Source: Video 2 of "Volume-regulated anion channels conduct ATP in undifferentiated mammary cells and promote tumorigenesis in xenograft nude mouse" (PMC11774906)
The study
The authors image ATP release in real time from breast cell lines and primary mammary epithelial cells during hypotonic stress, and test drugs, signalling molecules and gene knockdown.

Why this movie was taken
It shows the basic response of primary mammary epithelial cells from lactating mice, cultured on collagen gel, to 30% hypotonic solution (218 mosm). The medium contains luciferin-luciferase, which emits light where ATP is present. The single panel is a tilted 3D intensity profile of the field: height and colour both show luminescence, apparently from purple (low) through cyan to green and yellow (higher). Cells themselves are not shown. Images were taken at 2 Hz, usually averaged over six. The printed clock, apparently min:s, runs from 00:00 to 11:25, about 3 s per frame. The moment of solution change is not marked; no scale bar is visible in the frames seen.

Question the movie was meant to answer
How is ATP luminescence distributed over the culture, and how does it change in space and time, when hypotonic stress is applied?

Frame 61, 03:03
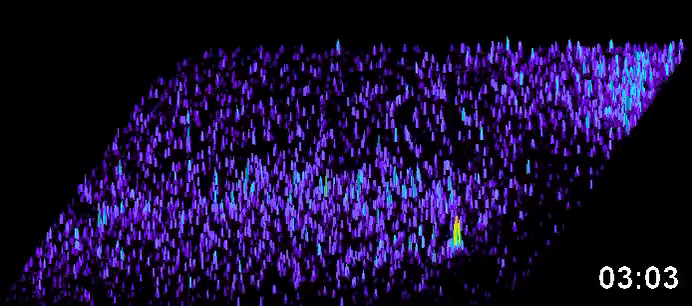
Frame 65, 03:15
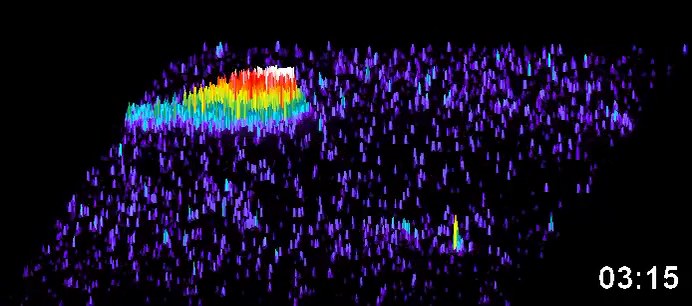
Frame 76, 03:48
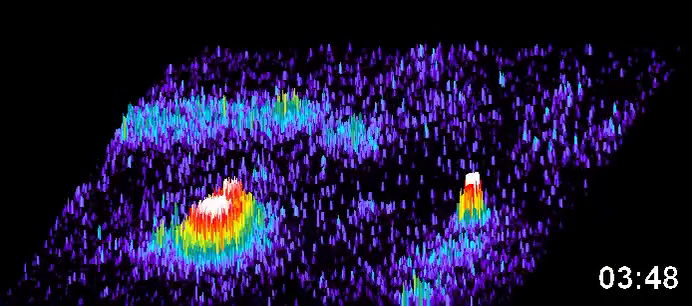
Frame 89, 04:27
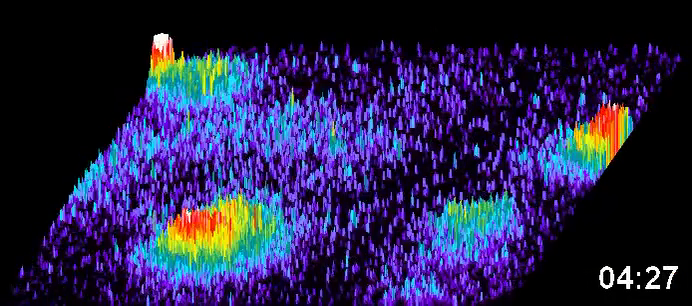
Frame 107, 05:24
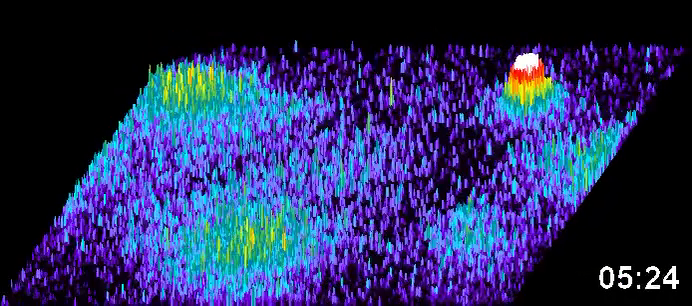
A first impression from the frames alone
A site of one saturating ATP pulse may fire a second saturating pulse almost three minutes later. Frames: the steep peak at 03:12, upstream end of the plume, and the steep saturated peak at 05:57–06:09 stand at almost the same place in the plot, within a small fraction of a cloud width. Between them only low haze is left there. The notes treated them as separate events and left large single pulses open to lysis. Inference: a cell that bursts should empty once, so two saturating pulses from one place favour a pathway that closes and reopens, or serial failure of cells in a fragile patch. Position is read from a tilted plot with slight frame jitter, so identity with one cell is not shown.

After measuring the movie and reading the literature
Two ATP bursts come from neighbours, probably different cells
Two strong bursts of ATP light almost three minutes apart look as if they come from one spot in a mammary cell culture, but their starting points lie about 40 to 55 micrometres apart, so they more likely come from two nearby cells than from one cell firing twice.

First, what cannot be tested: the movie has no cell outlines, no membrane dye and no raw stack, so neither cell identity nor lysis can be decided. The case is one pair of pulses.

A cell that bursts can empty its ATP only once, so two full-strength pulses from one cell would argue against lysis. The first reader saw such a pair, at 03:12 and 05:57. Both pulses are real. The first rises from background to the display ceiling in two frames and is drawn leftward into a plume. The signal falls to haze before the second appears in frame 118, a frame printed in Fig. 1B.

The shared site does not hold well at cell scale. Mapping colour back to height and then to the floor puts the onset cores at the same depth but 8.9-12.1 px apart sideways in all 15 settings tried, about 41-56 um by the printed bar. In seven of nine sharp events the core stayed within 4.5 px over five frames. Flow ran towards the second site, so it should not exaggerate the gap.

Several measurements cut the other way. The residue of pulse 1 is upstream, at x 285 or more, in only 11 of 18 frames, and pulse 2 later drifts right to 285. The right plot edge is steady within 3 px, but the left differs by up to 8 px; my first version understated this.

Near neighbours are unremarkable. Among 21 detected sharp onsets this is the only later pair under 60 um and none is under 25 um; chance alone gives such a pair in 30% of simulated fields. In cholera-toxin-treated MCF10A cells, movie 4 has no later pair within 13 px among 32 onsets. Movie 5 has one within 5 px among 86, as chance predicts, with planted repeats recovered in 11 of 12 cases; but it has an excess within 8-12 px, hinting at clusters.

I give about 75% to two nearby cells each firing once and 12% to one cell firing twice. Cause and mechanism are untested, and the pair says nothing either way about lysis versus a channel.

The authors describe intermittent sharp release and leave its pathway open; Suppl. Fig. S1 shows it in fibroblasts. PMC8307140 reports dye-positive bursts in fragile A549 cells and likens earlier mammary spikes to them. Nothing firm remains as new. One caution does: medium exchange carried the ATP of pulse 1, so a plume's centre is not its source.

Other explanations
1. One cell firing twice through a reversible pathway, about 12%. For: same depth within 1.1 px; signal fell to haze between pulses; pathway unknown and blocker-insensitive. Against: onset gap; 0 pairs within 25 um among 21 onsets; chance level within 5 px in movie 5, none in movie 4.
2. One multicellular cluster leaking at different points, about 10%. For: a broad cloud appeared nearby within one frame, 15 s before pulse 2; neighbour excess at 8-12 px in movie 5. Against: the cloud lies about 30 floor px nearer the viewer, roughly 280 um if the field is square.
3. Plot or display artefact creating a pulse, under 3%: pulse 2 is printed in Fig. 1B. Flow did distort pulse 1.
4. Lysis versus channel, for either pulse: untested.

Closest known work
PMC11774906 (source, opened): same movie and pattern; repeat firing per cell not analysed in the passages read.
PMC8307140 (opened), nearest outside paper: hypotonic ATP bursts in serum-deprived A549 cells co-localise with propidium iodide uptake and fit one cell's ATP content; it likens earlier mouse mammary epithelial spikes to them. Same: isolated bursts under hypotonic stress. Differs: dye-tested lysis, other cells; two-pulse sites not discussed in the passages read.
PMC8401269 (opened for passages): same group, same two patterns, no repeat-firing analysis there.
PMC5640625, PMC3883644 (openings only): astrocytes.
Left as new: nothing firm; only the measured spacing of one pair.

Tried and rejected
White caps on screen: same offset, but mixes height with depth. First event list: 59 detections, many cloud fragments; replaced by a stricter list of 21, which still includes the plume and some small flank detections. First chance model used a rough count of 25 sites (0.52 pairs, 40%); replaced by the 21 with the time filter. Movie 5: the closest pair (2.2 px) begins with a diffuse cloud when viewed. Matching Fig. 1B traces to movie times failed. My earlier statement that both plot edges moved 5 px or less was wrong and is corrected.

